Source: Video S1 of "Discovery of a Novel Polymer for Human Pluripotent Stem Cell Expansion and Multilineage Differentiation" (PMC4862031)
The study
The authors screen polymer microarrays for surfaces for human pluripotent stem cells, coat cultureware with a chosen copolymer, poly(HPhMA-co-HEMA), without protein preconditioning, and test cell expansion and directed differentiation on it.

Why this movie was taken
It belongs to the mesoderm differentiation test. Monolayers of human pluripotent stem cells on the copolymer were directed towards cardiomyocytes with activin A, BMP4, KY02111 and XAV393 (as spelled in the paper); the protocol on the Matrigel comparison surface takes 12 days. The exact cell line (HUES7 or BT1 are used in the paper) and the culture age are not stated for this movie. It is a single panel, apparently unlabelled transmitted light; the yellow-brown tint is not a marker, and the black corners lie outside the circular field of view. There are 285 frames of 640 by 480 pixels; frame interval and scale are not given, and no clock or scale bar is visible.

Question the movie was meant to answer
What, if anything, do the cells in this culture do during the recording, where in the field, and with what timing?

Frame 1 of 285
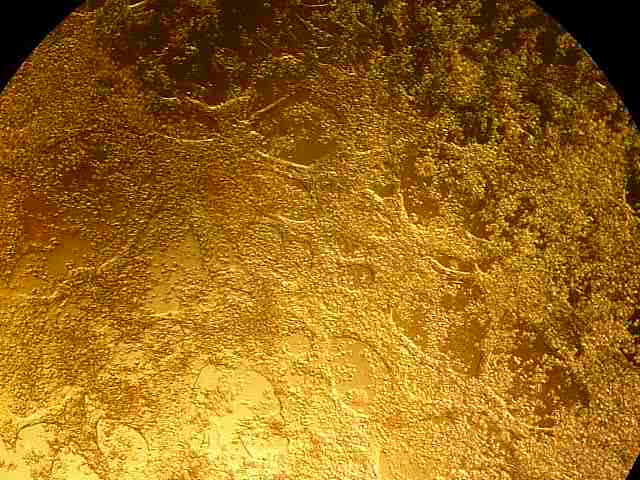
The culture is a sheet of human pluripotent stem cells pushed toward heart muscle on a synthetic copolymer, with no protein coating beforehand. From other work, activin A and BMP4 drive such cells into mesoderm; KY02111 and XAV (a tankyrase inhibitor that stabilises Axin) then damp Wnt signalling, which favours cardiac fate. Cells that complete this path build sarcomeres and handle calcium rhythmically: membrane depolarisation admits calcium, the sarcoplasmic reticulum releases more, myosin pulls on actin, and calcium is then pumped away. Gap junctions can spread each depolarisation, so coupled cells shorten almost together and tug on passive neighbours. The recording can test whether any of this machinery works here, and whether activity is local or shared.

At this moment the cells form a dense, nearly confluent layer, interrupted by smooth-edged gaps that look cell-free. Bright, curved cords and ridges cross the sheet, probably folds or bundles under tension, which would suggest that cells are well joined to one another and pull on their attachments. Along one flank the layer becomes coarse and clumped, perhaps piled-up cells or dead, rounded ones resting on top. Nothing here identifies cardiomyocytes: without a label, only repeated, self-driven shortening in later frames would reveal them.

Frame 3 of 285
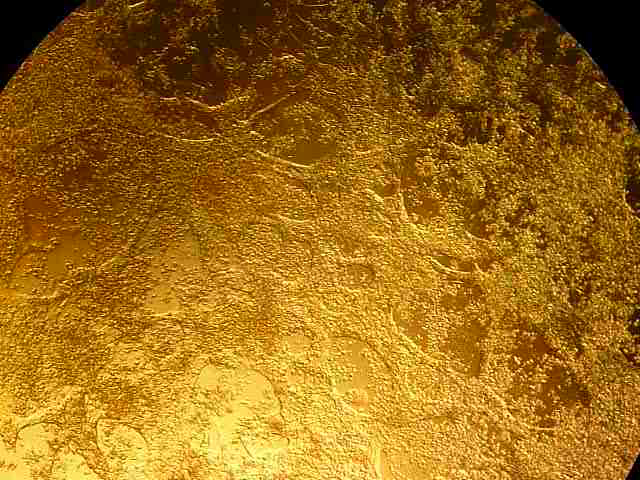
The sheet is already moving, although by less than the eye picks up between neighbouring frames. From frame 1 to frame 3 the cells between the ring-shaped gap and the largest pale gaps shift by about half a pixel toward the ring-shaped gap. The finely grained cells on the side away from the coarse flank shift the same way by nearly a pixel. The cord beside the upper dark gap, seated in the sheet between them, moves only slightly back toward its gap, and the coarse flank hardly moves.

Unequal shifts like these cannot come from jolting the dish, which would carry every cell equally. Cells pulling on joined neighbours, or neighbours springing back after a pull, would produce them. Sarcomere shortening is the likely engine in a culture pushed toward heart muscle, but three frames show only one piece of a movement, so neither a beat nor a rhythm can be claimed. The cords and gap margins keep their overall form, so the movement is small compared with the sheet's steady architecture.

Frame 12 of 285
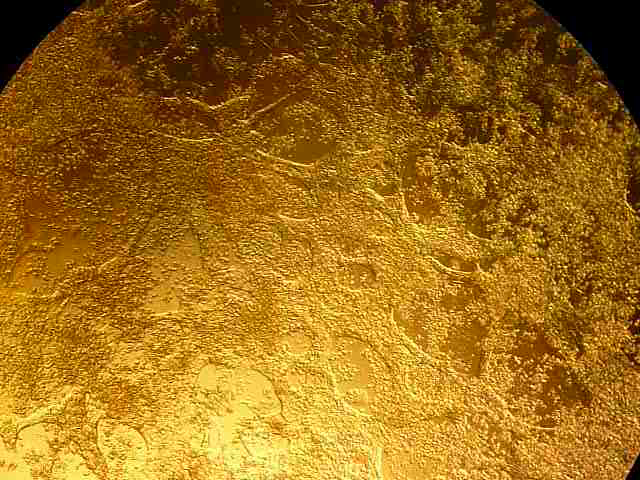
The sheet makes a pull and begins to recover from it between frames 3 and 12. The central cells below the ring-shaped gap are drawn toward that gap by more than a pixel, reach their furthest point near frame 8, and have slid most of the way back by frame 12. The cells inside the coarse flank move as well, but later and along a different line: they shift outward, away from the central sheet, reaching their limit near frame 12.

Movement in different directions at different moments means that parts of the sheet are shortening or being stretched in turn. Out and back in a few frames is too fast and too reversible for crawling cells or a retracting edge, and it suits actin and myosin in sarcomeres engaging and then releasing as calcium is cleared. The cells stay attached throughout: gap margins move with their neighbours and return instead of tearing free. One pull and partial recovery is not yet a rhythm.

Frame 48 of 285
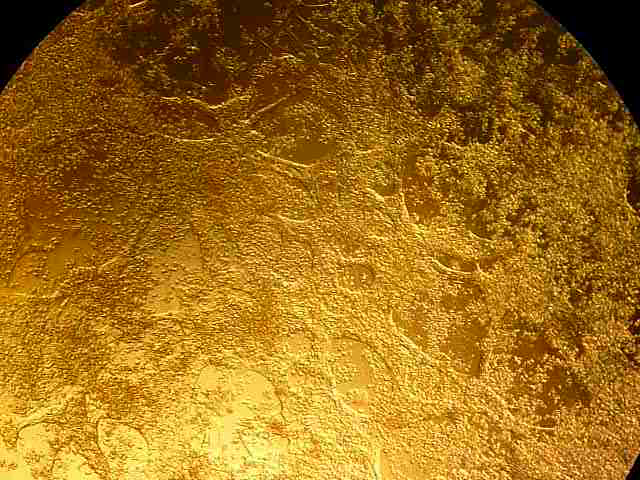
The sheet is beating: it makes one complete contraction cycle and starts another between frames 12 and 48. It comes to rest around frame 17. Cells around the largest pale gaps then pull, and the central sheet is drawn toward them, furthest near frame 22. The cord beside the upper dark gap follows at about frame 26 and the coarse flank at about 27, both tugged toward the central sheet. The central cells swing back past their resting place toward the ring-shaped gap near frame 34, settle again by about 42, and at frame 48 are at full pull once more.

Self-driven, repeated shortening is what identifies working cardiomyocytes here without a label: calcium release makes the sarcomeres shorten, and its removal lets them lengthen. Successive pulls lie about 26 frames apart. Because distant cells join each cycle, the active cells are coupled, probably by gap junctions that pass on excitation and by cell junctions that pass on tension. The total swing in the central sheet is about three pixels.

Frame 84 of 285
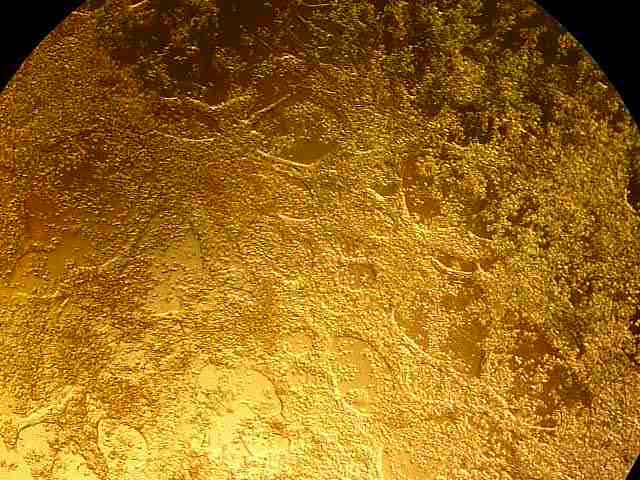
The sheet keeps beating from frame 48 to frame 84, with two clear pulls of the central cells toward the largest pale gaps, near frames 48 and 69. The second comes after only about 21 frames, sooner than the one before, so the pacemaker rhythm is regular but not fixed; in other work, spontaneous beating of such cells varies from beat to beat (PMC6773847). After each pull the central sheet recoils past rest, near frames 57 and 79, and pauses near frame 63.

The short curved cord, the cord beside the upper dark gap and the coarse flank are pulled in after the centre, at about frames 72 to 74. The order repeats that of the previous beat, which suggests that each cycle starts in the same region. At frame 84 the sheet is caught while relaxing: the central cells are still displaced toward the ring-shaped gap, and the flank is at its outward limit. The gap margins move only within each cycle and do not retract for good, so adhesion to the copolymer survives repeated contraction.

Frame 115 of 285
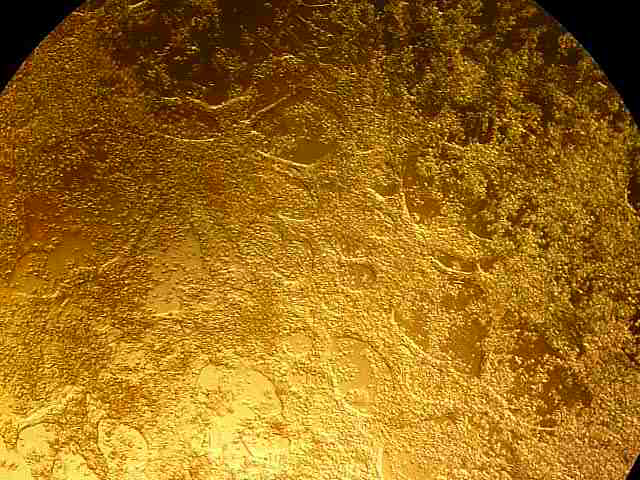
The sheet completes one whole beat between frames 84 and 115 and is at rest again at the end. The central cells settle by about frame 91, are drawn toward the largest pale gaps near frame 96, recoil to their opposite limit near frame 107 and return to rest by 115. Cells around the pale gaps hold their shortened position for about eight frames, nearly a third of the cycle, before letting go, as expected when calcium stays high for a while and is then pumped away.

The cord beside the upper dark gap takes part. It shifts by most of a pixel toward the central sheet, furthest near frame 100, and returns. Because it lags the centre by about four frames and moves less, it is probably pulled by neighbouring muscle cells, with tension lost to adhesion on the way. Frames 84 and 115 both lie close to the quiet part of the cycle and look alike; the contraction lies between them.

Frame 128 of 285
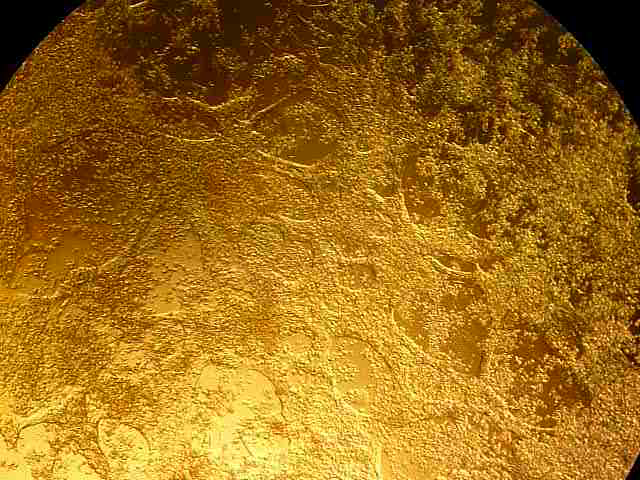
The sheet fires another beat between frames 115 and 128, and its parts move in order. All is quiet until about frame 119. Cells around the largest pale gaps shorten fastest at about frame 120, and the central sheet is furthest drawn toward them at 122. The short curved cord follows at 124, the cord beside the upper dark gap at 125 and the coarse flank at 126. By frame 128 the central cells are already moving back past rest, while the flank is still pulled inward.

The movement therefore spreads from the pale-gap region into the rest of the sheet over about four to six frames, roughly a fifth of the cycle. A wave of excitation passed through gap junctions would produce such an order. Passive tugging contributes too, and in other work the order of motion in such sheets does not always follow the electrical wave (PMC7511828), so the pacemaker cannot be placed from motion alone. The repeated lead of the pale-gap cells makes a source there, or beyond the edge of the field, the best guess.

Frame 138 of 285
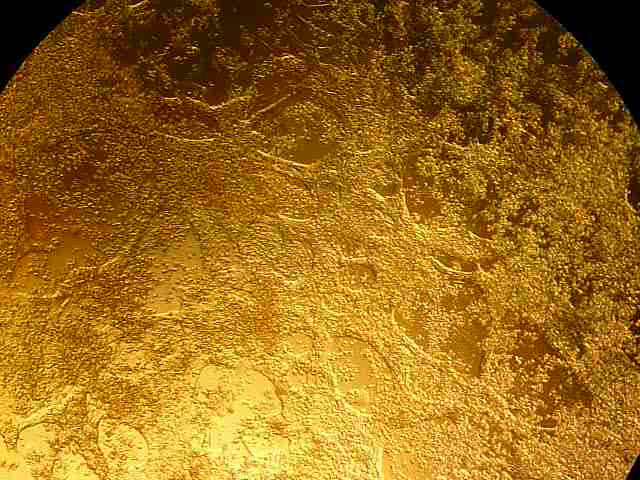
The sheet is in the recoil half of a beat between frames 128 and 138. The central cells travel past their resting place toward the ring-shaped gap, reach their limit near frame 133 and are nearly back at rest by 138. The coarse flank, pulled strongly inward at frame 128, swings the other way and stands at its outward limit by frame 137 to 138. The finely grained cells on the opposite side are drawn back furthest at about 134.

Simple elastic recoil should stop at rest, so this overshoot calls for a second pull from cells that shorten later, on the far side of the central sheet. Each patch would then be stretched first toward the early region and next toward the late one. In other work, stem-cell-derived heart cells on rigid plastic show multiphasic motion of this kind even though their action potentials are uniform, because unequal neighbours on a stiff, adhesive surface stretch one another (PMC9299844). A similar tug between unequal neighbours is a reasonable reading here, though force was not measured.

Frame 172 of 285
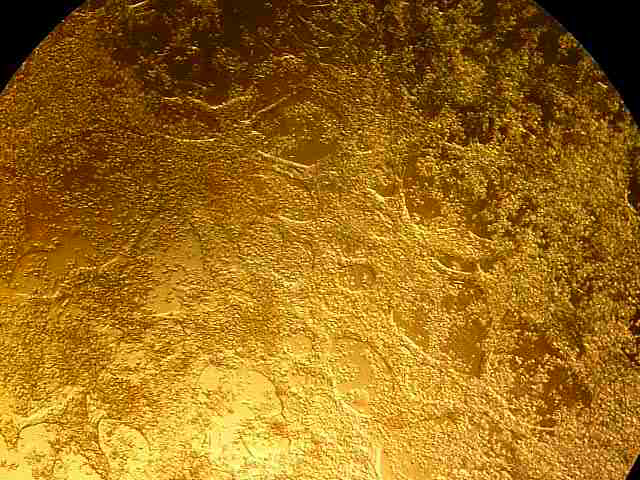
The sheet passes through one full beat and enters another between frames 138 and 172. After a pause near frame 140, the central cells are drawn toward the largest pale gaps near frame 146, recoil to the opposite limit near 157, and pause again near 165. The next pull peaks near frame 171, about 25 frames after the last, so frame 172 lies at the height of a contraction.

The forked cord at the flank's border is displaced toward the central sheet by about a pixel in each beat, near frames 149 and 173, and returns. Its branches keep their arrangement, which fits a passive bundle carried by active neighbours. The ring-shaped gap moves with the sheet too, by more than a pixel and a half between its extremes, and its small bodies travel with it, so they are probably attached to the cell layer around them. The swing is as large as in earlier beats, with no sign of tiring or of cells detaching from the copolymer.

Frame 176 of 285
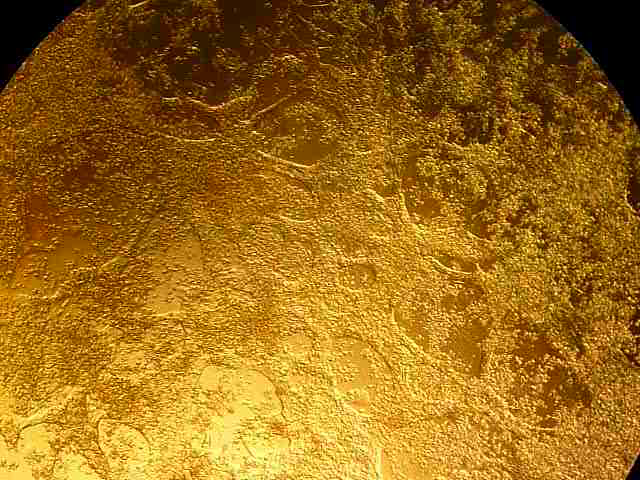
The sheet is in the middle of a contraction, and these few frames catch the pull passing outward. The central cells, drawn well toward the largest pale gaps at frame 172, lose that displacement and are slightly past rest by 176. Over the same frames the coarse flank is dragged inward by about a pixel, furthest near frame 174 to 175, and the cord beside the upper dark gap is pulled toward the central sheet, furthest at 174. The centre is thus releasing while its surroundings are still being tugged.

The ring-shaped gap slides back by more than half a pixel with its neighbours, and the blurring of the small bodies inside it comes with this movement. Opposed timing in adjacent regions shows that the sheet does not shorten as one block: activation and relaxation are staggered, probably through conduction delay and unequal strength among the cells.

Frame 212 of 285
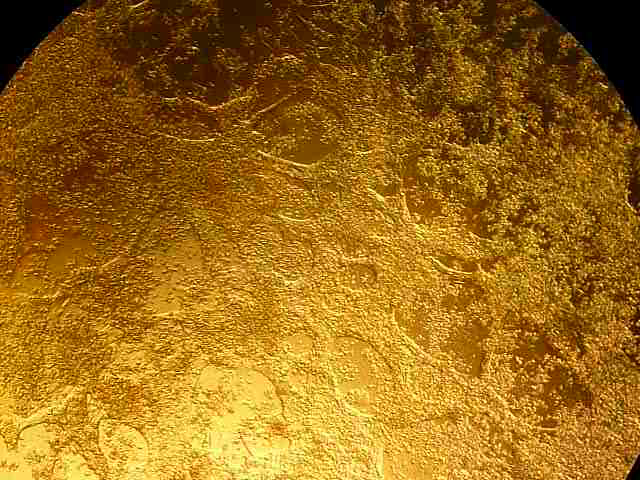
The sheet finishes one beat and makes another between frames 176 and 212. The central cells reach the end of their recoil near frame 181, rest near 191, are drawn toward the largest pale gaps again near 197, recoil by 208 and are settling at 212. The interval from the previous pull is about 26 frames. The cord beside the upper dark gap follows at about frame 200 and the coarse flank at about 201, the same lag behind the centre as before.

Repetition of the same order beat after beat points to a stable leading region and fixed coupling, rather than scattered cells twitching independently. At frame 212 the flank is again at its outward limit, and the gap cord lies slightly toward its gap. The rest between beats lasts only some eight to ten frames, so the sheet spends more of each cycle moving than still. That leaves room for slow or staggered relaxation, common in immature cardiomyocytes whose sarcoplasmic reticulum clears calcium weakly, though calcium was not recorded here.

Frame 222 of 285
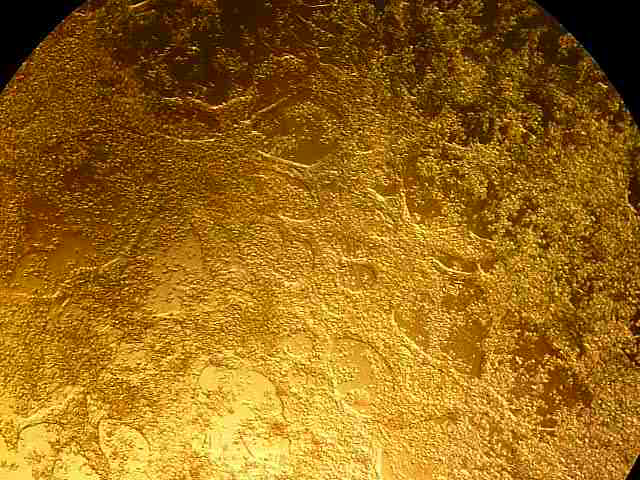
The sheet rests and then begins a new beat between frames 212 and 222. The last relaxation ends by about frame 216. Cells around the largest pale gaps then shorten, moving fastest near frame 220, and by 222 the central cells have been drawn toward them to nearly their furthest point. The coarse flank and the cord beside the upper dark gap have not yet been displaced from rest.

This frame therefore separates leaders from followers: the pale-gap region and the centre are contracting while the cord and flank wait. The cord's small change since frame 212 is the end of its previous recoil, not a new pull. A delay of this kind between neighbouring regions of one joined sheet is what a travelling excitation, or a pull passed from cell to cell through a yielding layer, would give. Because the centre pulls the tissue between itself and the cord, the cord should be a follower in either case.

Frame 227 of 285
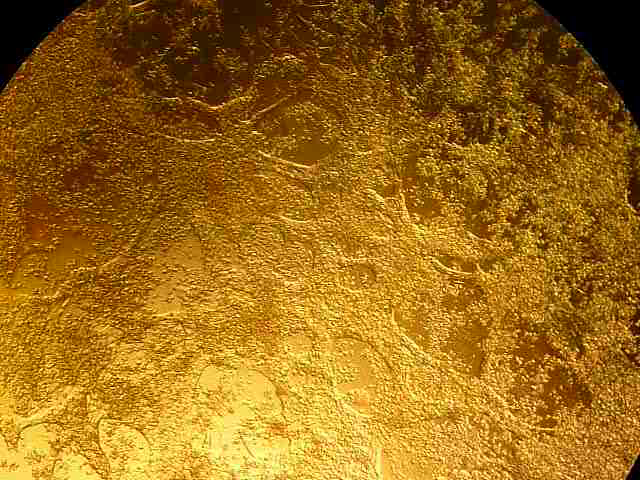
The contraction spreads across the sheet between frames 222 and 227. The central cells hold their full pull at frame 223 and have released most of it by 227. The cord beside the upper dark gap, at rest at frame 222, is drawn toward the central sheet by half a pixel, with its lower corner moving nearly a whole pixel by frame 225 to 226. The forked cord shifts the same way at 225, and the coarse flank is dragged inward by more than a pixel by 226 to 227.

The change in the cord's outline at the gap's lower corner is thus real movement: the corner is pulled more than the rest, so the cord changes its angle. Followers are pulled as the leader lets go, so force is handed on through the layer over about four frames. Whether the flank's cells also contract themselves is uncertain; being dragged inward needs only that they are joined to cells that do.

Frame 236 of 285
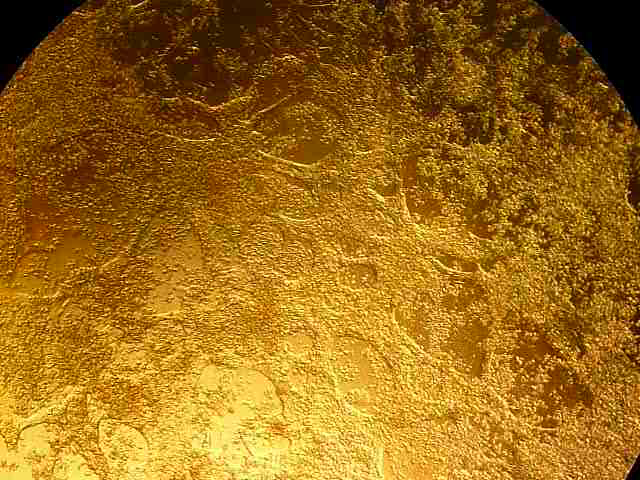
The sheet goes through the recoil of its beat between frames 227 and 236. The central cells travel past rest toward the ring-shaped gap by more than a pixel and a half, are furthest at frame 234 and have started back by 236. The cord beside the upper dark gap moves back toward its gap, and its lower corner, drawn toward the central sheet at 227, lies on the other side of rest by 236. The paired cords and the coarse flank swing outward together, away from the central sheet.

The change of bend at the gap corner in this interval therefore belongs to release and back-pull, and not to the start of a beat. All these sites move at once because they share the same layer, even though their directions differ. The far, finely grained side is drawn back furthest near frame 235, together with the centre, which fits late-shortening cells beyond it pulling while the early region relaxes.

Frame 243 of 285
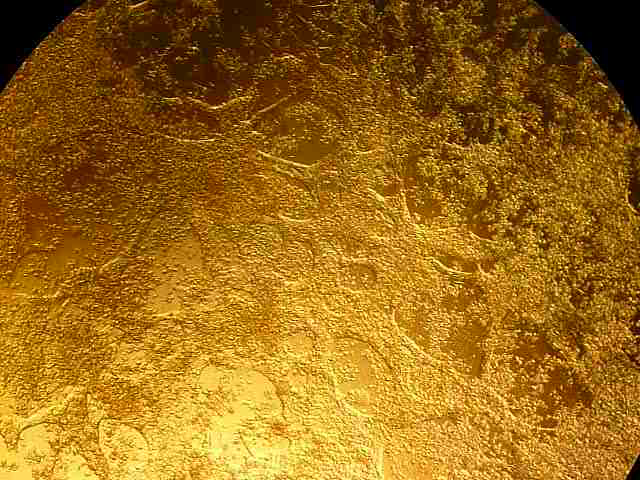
The sheet relaxes between frames 236 and 243 and comes to rest near frame 242. The central cells give up their backward displacement and settle at their resting place, and the coarse flank drifts in from its outward limit. The cord beside the upper dark gap returns with them, its lower corner reaching its resting position by 243. The paired cords also move back slightly, and this accounts for the change in the space between them.

The return is slower than the pull that began the beat, as expected when relaxation depends on calcium being pumped back into the sarcoplasmic reticulum and on the stretched layer settling elastically. The two cord sites recover in the same few frames, which supports one coupled beat over separate local twitches. At the end of the interval nearly everything is still, and the sheet is ready for the next excitation.

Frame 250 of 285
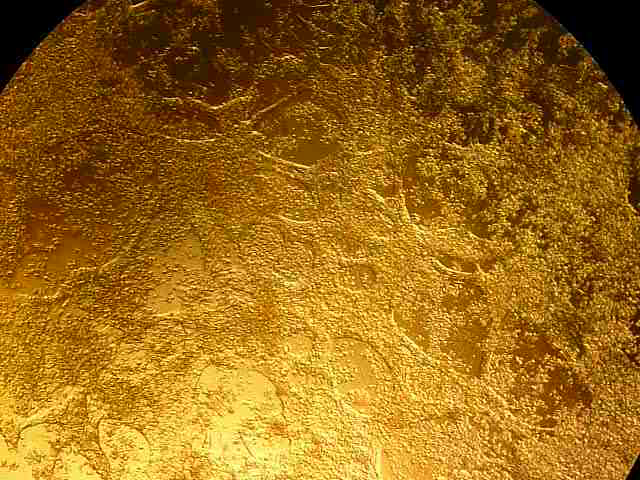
The sheet beats again between frames 243 and 250. Cells around the largest pale gaps move fastest near frame 245, the central cells are furthest drawn toward them at 247, about 24 frames after the last pull, and by 250 they are on their way back. The forked cord and the cord beside the upper dark gap are both pulled toward the central sheet by frame 249 to 250. The coarse flank, still until about 247, is dragged inward by about a pixel at 250.

The straighter look of the gap cord at frame 250 is its pulled position. The paired cords move too, by about half a pixel toward the centre, so the altered space between them reflects the same event. The ring-shaped gap is carried with the central cells and released with them. Each structure thus repeats the part it played in the preceding beat, as expected if the same coupled cardiomyocytes drive every cycle.

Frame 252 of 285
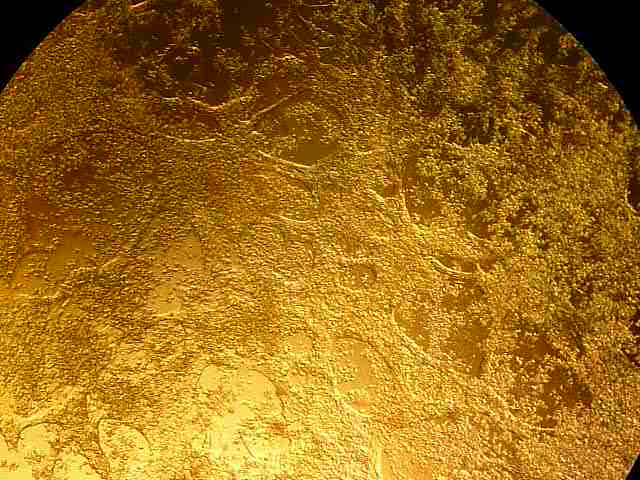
The sheet is passing from pull to release between frames 250 and 252. The central cells lose most of a pixel of their displacement and cross their resting place by 252. The coarse flank is at its furthest inward position, reached at frame 251. The cord beside the upper dark gap and the forked cord have begun to slide back from the central sheet.

The cells at the far edge, on the side away from the flank, are still being drawn in, so they are late members of this beat. The crisper relief among the finely grained cells comes partly with this movement. In such a short window the main lesson is about order: the leading region near the pale gaps still holds some of its pull, the centre has released, and the edges on both sides are at or near their peaks. A sheet whose cells all received their signal at once and were equally strong should not be so spread in time.

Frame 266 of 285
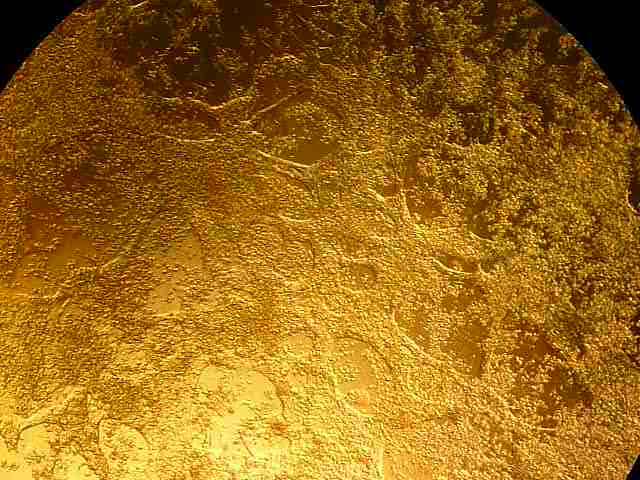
The sheet completes its recoil and returns to rest between frames 252 and 266. The central cells are drawn back toward the ring-shaped gap, furthest near frame 258, then settle by about 264 to 266. The coarse flank moves outward from the central sheet until about frame 261 to 262 and then drifts back, opening and tilting the small hollows and the space between the paired cords. The cord beside the upper dark gap shifts back toward its gap and is at rest by 266.

The change in the paired cords is therefore part of a beat involving the whole layer. It marks the relaxing half, when tension from the centre has gone and the flank is pulled or springs outward. The ring-shaped gap moves as well, by about a pixel, with the cells around it. Frame 266 falls in the quiet phase, so its resemblance to frame 243 comes from both being caught near rest.

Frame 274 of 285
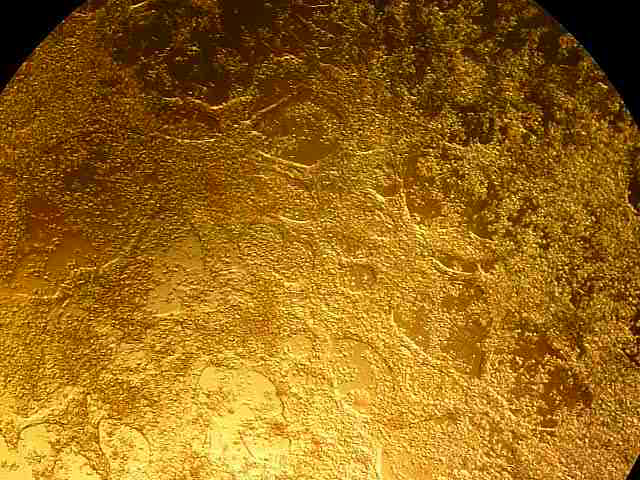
The sheet rests until about frame 270 and then contracts again, reaching the height of its central pull at frame 274. Cells around the largest pale gaps move first, fastest near frame 271, and the central cells are drawn toward them. By 274 the forked cord and the lower corner of the gap cord have just begun to be pulled, while the coarse flank has hardly moved. This is the eleventh central pull seen at its peak, about 27 frames after the last.

The eleven pulls average 25 frames apart, with intervals of 21 to 27, and the total swing of the central cells has stayed near three pixels. Compression refresh could not explain this: different regions move in different directions, in a fixed order, and then return. If the movie plays at ordinary video rate, still a guess, the rhythm is about one beat per second. The steadiness suggests a dominant pacemaker region driving a coupled layer of cardiomyocytes.

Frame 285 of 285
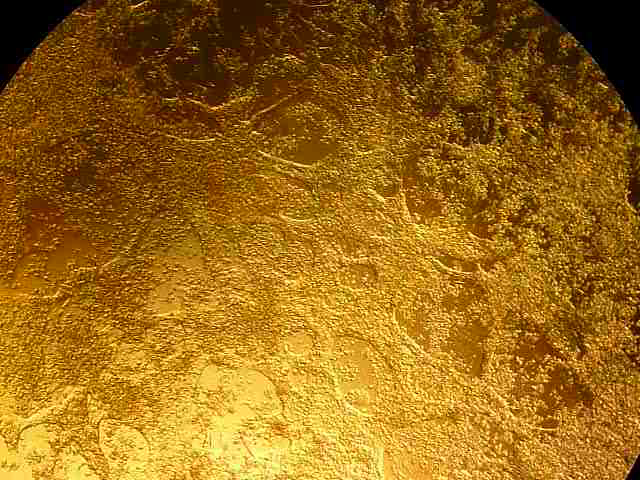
The sheet carries out the rest of its last beat, and the movie ends partway through the recoil. The cord beside the upper dark gap and the coarse flank are pulled toward the central sheet, furthest near frame 277, about three frames after the centre. The central cells then release, cross rest near 279 and are displaced toward the ring-shaped gap by 285. By then the gap cord has swung back toward its gap and the flank has moved outward. The cord's sharper bend at the end therefore belongs to release, not to a new pull.

Over the whole recording the culture beats as a coupled layer that stays attached to the copolymer: movement is strongest between the ring-shaped gap and the largest pale gaps, reaches the cords and the coarse flank a few frames later, and ends on the far, finely grained side. Rhythmic, reversible shortening makes working cardiomyocytes the clear explanation, although no marker shows what fraction of the cells they are.

